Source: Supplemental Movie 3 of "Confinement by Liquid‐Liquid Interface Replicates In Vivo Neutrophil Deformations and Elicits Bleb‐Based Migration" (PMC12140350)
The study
The authors build microchannels bounded by a deformable liquid-liquid (oil-media) interface to study how human neutrophils move when confined by a soft barrier. They also film neutrophils in living zebrafish larvae for comparison with the channels.

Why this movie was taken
It is the in vivo part, showing spontaneous neutrophil movement in the epidermis of a tricaine-anaesthetised transgenic larva three days post-fertilisation (Tg(LyzC:TagBFP/LyzC:H2B-mCherry) x Tg(Krtt1c19e:acGFP)), mounted in agarose. No drug or wound is described. Blue is TagBFP in the neutrophil cytoplasm; red is H2B-mCherry in the neutrophil nucleus (overlap with blue can look magenta); green is acGFP in the cytoplasm of basal keratinocytes. Imaging was by spinning-disk confocal, in the yolk sac and neck region, with z-steps of 3 µm; frames are probably maximum intensity projections. Single panel, one frame every 10 s, clock in mm:ss from 00:00 to 10:00. Scale bar 20 µm.

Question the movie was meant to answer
As a neutrophil moves through the epidermis, how do its shape and nuclear position change, and what, if anything, happens to the shape of the surrounding keratinocytes?

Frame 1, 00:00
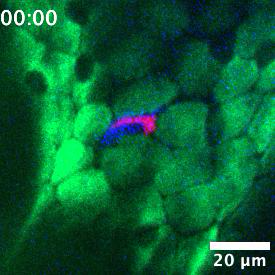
The system is a neutrophil moving through living skin. At three days the larval epidermis is essentially two cell layers, an outer periderm and the basal keratinocytes labelled here by cytoplasmic acGFP. Neutrophils generally crawl by actin-driven protrusion at the front and myosin contraction at the rear, with little need for strong adhesion when confined. The nucleus is their bulkiest stiff part, although its segmented shape makes it unusually pliable. Keratinocytes are soft but held by junctions and their own cortex, so a neutrophil can squeeze to fit existing gaps, push its neighbours aside, or do both. The movie tests that balance.

At the start the neutrophil is already confined. Its body is drawn out and wedged between keratinocytes, and its H2B-mCherry nucleus is stretched into a bent band about 15 µm long, hooked at the end that abuts a rounded keratinocyte. Most of the TagBFP cytoplasm lies along and beyond the other end of the nucleus, while a thin cytoplasmic process reaches past the hook into the cleft between that rounded cell and its neighbour. The cleft continues as an acGFP-poor seam, a possible route. One frame cannot give the direction of travel, and a projection cannot settle whether the neutrophil lies between the keratinocytes or partly beneath them.

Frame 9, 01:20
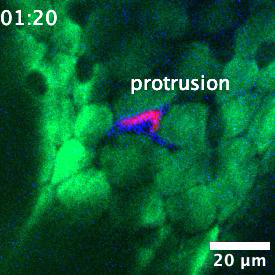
The neutrophil is exploring two routes around one keratinocyte, and its thin processes are already parting the keratinocytes. Its existing process stays in the cleft on one side of the rounded cell. From about 00:40 a second TagBFP-filled process grows from near the nuclear hook into the seam on the other side, reaching roughly 9 µm by 01:20. That is about 11 µm/min, fast enough for actin-driven extension, though actin is not labelled. The opposite end withdraws about 3 µm, so this is probably the rear, with myosin contraction pushing cytoplasm forward.

The nucleus advances only 1–2 µm and changes from a bent band to a wedge whose two arms meet against the rounded keratinocyte. It stays at the fork and enters neither thin process. In other leukocytes, fronts compete (PMC10150694) and a forward nucleus helps gauge which gap is wider (PMC12307229); that could be happening here.

The seam beside the rounded keratinocyte was a line about 1 µm wide or less. As the process enters, the acGFP-free space at its mouth opens to 2.5–3 µm, and ahead of that the seam opens to about 2 µm, only as far as the process has reached. The cells away from these borders keep their shapes, so the yielding is local.

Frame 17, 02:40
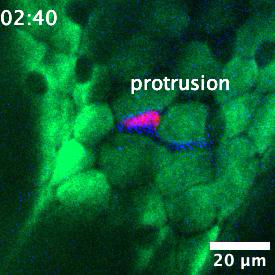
The neutrophil is resolving its two-way choice: one process wins and the other is lost. The newer process runs on along the rounded keratinocyte's border, gaining about 12 µm to reach the wider acGFP-poor gap on the far side by about 02:20. It then stops lengthening, while TagBFP persists along it. The older process shortens from about 01:50 and is essentially gone by 02:20, just as the newer one arrives. In neutrophil-like cells at a fork, stretching between two fronts is thought to weaken both until one retracts (PMC10150694); that could explain this, but tension is not reported here.

The nucleus has not followed. Its leading face stays against the keratinocyte while its trailing end comes forward about 1 µm and the cell rear nearly 4 µm, so the wedge shortens into a blunter, more compact mass. Rear contraction is probably packing it against the fork.

The keratinocytes respond on both sides. Where the process has passed, a border with almost no visible seam is now parted by 2.5–3 µm of acGFP-free space. In the cleft that the older process left, the neighbours close from nearly 3 to under 2 µm. Thin cytoplasm alone thus holds keratinocytes apart, and they come together when it withdraws.

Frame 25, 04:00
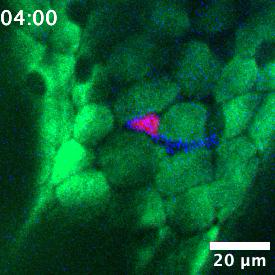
The neutrophil is moving its contents into the winning process, prying the keratinocytes further apart, and its nucleus is beginning to turn toward the same route. TagBFP that lay beside the nucleus thins out, while the process around the rounded keratinocyte becomes fuller. Its tip gains only about 2 µm, so the front is filling more than lengthening. The rear comes forward another 2–3 µm, consistent with myosin contraction squeezing cytoplasm past the nucleus, although myosin is not labelled.

The nucleus shortens from about 13 to 10 µm, fastest after 03:30, and the wedge becomes a triangle. Its front face stays flat against the keratinocyte, but one corner now points about 3 µm into the mouth of the chosen seam. Cytoplasmic flow, cytoskeletal pulling or pressure from behind could each turn it this way.

The keratinocytes yield to the filling process before any nucleus arrives. The acGFP-free channel near the fork widens from about 3 to nearly 5 µm between 03:00 and 04:00, with the rounded keratinocyte and its opposite neighbour each giving way by up to about 1 µm. A notch opens where neighbours meet. Nucleus and keratinocytes are therefore deforming together, in different places.

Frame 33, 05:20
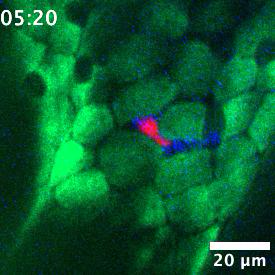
The neutrophil has begun threading its nucleus into the winning route, a small part first. The corner that had turned toward the seam is drawn out steadily into an H2B-mCherry arm about 2 µm wide, whose tip advances roughly 6 µm by 05:20. The bulk, about 5 µm across, stays at the fork, so the triangle becomes a teardrop with a tapered front. This could be one nuclear lobe entering ahead of the others, or chromatin flowing forward inside a pliable envelope; the resolution cannot separate these.

TagBFP overlapping the nucleus thins while cytoplasm collects at the process tip in the wider gap, which barely advances. The nuclear rear comes forward about 2–3 µm, less than its tip, so the nucleus is stretching as well as moving. Pulling from the front, pushing from a contractile rear, or both would fit.

The keratinocytes hold the shape the process gave them. The rounded keratinocyte's face beside it is pressed nearly straight, and the channel there stays about 5 µm wide, while the mouth at the fork stays near 3 µm. The nucleus therefore narrows at the mouth to enter a space that cytoplasm has already opened. Dendritic cells in dense surroundings dilate a path with actin ahead of the nucleus (PMC12307229); whether this neutrophil does so is unknown.

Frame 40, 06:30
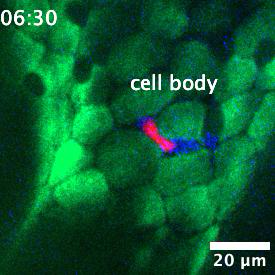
The neutrophil is passing its nucleus through the constriction by moving nuclear material from the rear to the front. The leading H2B-mCherry tip advances only about 2 µm, but from about 05:40 it swells from roughly 2 to over 3 µm wide while the bulk at the fork slims slightly, to about 4.5 µm. The teardrop thus becomes a dumbbell with a waist just under 3 µm beside the rounded keratinocyte. Segmented lobes passing in turn, or chromatin flowing through a pliable nucleus, would both fit.

The cell rear creeps forward about 2 µm, with a small TagBFP cap still behind the nucleus. The process ahead thickens but its tip hardly moves, so the neutrophil is shifting its contents into the established front. Rear contraction could drive this, though front pulling is not excluded.

The keratinocytes give way a little more along the filling channel, which widens by about half a micrometre to just over 5 µm near the fork and nearly 4 µm further on. The mouth does not widen, staying near 3 µm. At this tightest point the nucleus accommodates the keratinocytes; beyond it the keratinocytes accommodate the neutrophil.

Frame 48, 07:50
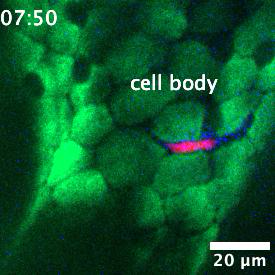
The neutrophil gets its nucleus clear of the fork and into the channel between keratinocytes, with front and nucleus starting to move together at about 06:40. The stalled leading process crosses the wider gap and enters the next seam, about 6 µm further by 07:00 and about 14 µm by 07:50. This fits renewed actin-driven protrusion.

The nucleus follows like an inchworm. Its rear empties forward between 06:40 and 07:20, turning the dumbbell into a compact wedge about 12 µm long and 4–5 µm wide. Its front then shoots ahead roughly 5 µm in 20 s, leaving a straight rod about 16 by 3–4 µm. Rear contraction probably drives the first step, while forward pulling or release from the constriction could explain the second. A thin TagBFP tail trails behind.

The keratinocytes part again at each new place the cell enters. The next seam, barely visible before, opens to about 3 µm around the process, and the keratinocyte beside it shifts about 2 µm into the wider gap. Near the fork the channel was already wide enough for the nucleus, but close to the gap it widens by about 1–2 µm as the nucleus arrives. Behind the nucleus, the rounded keratinocyte bulges back 1–2 µm and the cleft narrows, as expected if the borders had been held apart.

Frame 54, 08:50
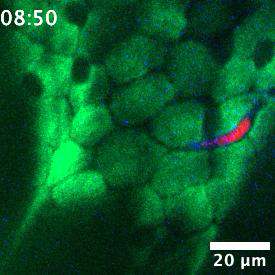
The neutrophil is now running freely, its nucleus sliding through the channel rather than being remodelled bit by bit at a fork. The nuclear front advances about 15 µm in the minute, faster after 08:10 once it crosses the wider gap, and the rear follows by a similar distance. On the way the rod becomes a curved comet, with its bulk, 3–4 µm wide, in front and a thin H2B-mCherry taper behind. The leading process opens the way along the next seam, lengthening by roughly 10 µm, while the TagBFP tail withdraws. Pulling from the front could stretch the nucleus against rear drag, or its last lobe may simply trail.

The keratinocytes close behind the cell as clearly as they opened ahead of it. Near the fork the borders, still about 4 µm apart at 07:50, come to within 1–2 µm, with both neighbours moving in. Closure runs along the channel just behind the withdrawing tail, as expected of passive elastic recoil once the cell leaves; active keratinocyte movement is not excluded. Around the nucleus, the next seam widens further, from about 3 to nearly 4 µm. Neutrophil and keratinocytes therefore both deform, the keratinocytes reversibly.

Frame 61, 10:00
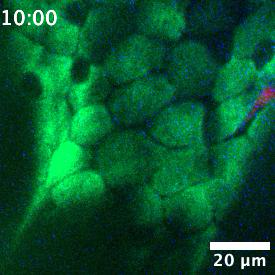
The neutrophil leaves the field along the keratinocyte border, nucleus still elongated and a TagBFP tail withdrawing last. The H2B-mCherry front and rear each advance about 8–9 µm by 09:20, so the nucleus largely translates, its comet straightening into a spindle. By 09:40 its front meets the field edge, hiding its full length, but the visible rear keeps moving at about the same pace. The front looks broader where several keratinocytes meet, with a taper still in the seam, consistent with a pliable nucleus filling the available space. The H2B-mCherry signal dims while acGFP does not, so the nucleus may be tilting or moving out of the imaged depth.

The keratinocytes close in again. The channel that held a nucleus 3–4 µm wide narrows to about 2 µm near the wider gap, less so around the remaining tail. The border beside the rounded keratinocyte is back to the thin seam it was at the start, and the keratinocyte that had been pushed into the wider gap comes part of the way back. The wider gap itself stays open; it was there before the cell arrived. Local closure within a minute or so favours elastic recoil, though tension was not measured.

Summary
A neutrophil crosses living epidermis by sending thin cytoplasm ahead, which parts the keratinocytes, then reshaping its nucleus to follow, while the keratinocytes close behind it. At 00:00 it is wedged between keratinocytes, its nucleus bent against a rounded one. From about 00:40 it probes both sides of that cell, and by 02:20 one process has won and the other has withdrawn. TagBFP cytoplasm fills the winning process, widening the channel to nearly 5 µm by 04:00, while the nucleus turns toward it. The nucleus then threads through as a teardrop (05:20), a dumbbell (06:30) and finally a rod about 16 by 3–4 µm (07:50). The front, stalled for several minutes, surges from about 06:40. The nucleus then slides on almost freely and reaches the field edge by 09:40, so nearly 40 µm of its roughly 50 µm of travel falls in the last three minutes. Actin protrusion and rear myosin contraction probably drive this, but neither is labelled.

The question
The movie answers both parts for this one cell. The neutrophil becomes long and thin, and its nucleus trails the leading process, changing from bent band to wedge, teardrop, dumbbell and rod (00:00, 02:40, 05:20, 06:30, 07:50).

The keratinocytes deform locally and largely reversibly, first for the process and then for the cell body. The winning seam was filmed before the cell entered it. It was about 1 µm wide or less, opened to 2.5–3 µm around the thin process (02:40) and to about 5 µm near the fork as cytoplasm filled it (04:00–06:30), before the nuclear bulk arrived. Closer to the wider gap it widened by another 1–2 µm as the nucleus entered (07:20–07:50). Behind the cell it closed to its starting width (08:50–10:00). The next seam opened the same way from 06:40. The mouth at the fork stayed near 3 µm, and there it was the nucleus that narrowed. Depth and forces remain unknown, since the view is probably a projection.

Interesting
1. The neutrophil withdraws its losing process by 02:20, before its nucleus enters either route. The lost route looked at least as open at 00:00, but it closed once its process left, so part of that opening was the neutrophil's own doing. Competition between fronts, as in neutrophil-like cells at a fork (PMC10150694), may set direction rather than gap width or nuclear gauging alone. The order is clear; the cause is uncertain. Actin and myosin reporters, with seam widths measured in 3D across many choices, would test it.

2. The front stalls while the nucleus squeezes through, then both move off together at 06:40. Nuclear passage may limit the supply of cytoplasm or membrane to the front, or the front may simply have met the wider gap. In dendritic cells, actin shifts from the front to a central pool that dilates the path when the cell body is constricted (PMC12307229), which would also fit the channel opening ahead of the nucleus. Confidence is low to moderate. Actin and myosin imaging, local inhibition and softer nuclei (altered lamin) could separate these.

3. Borders close just behind the withdrawing tail, and the lost route closes too, but the wider gap, present from the start, persists. Elastic recoil probably seals the borders, whereas the gap may be a pre-existing space or a dim or unlabelled cell. Closure is well supported, its mechanism less so. Laser cuts, keratinocyte myosin inhibition and a membrane label would test both.

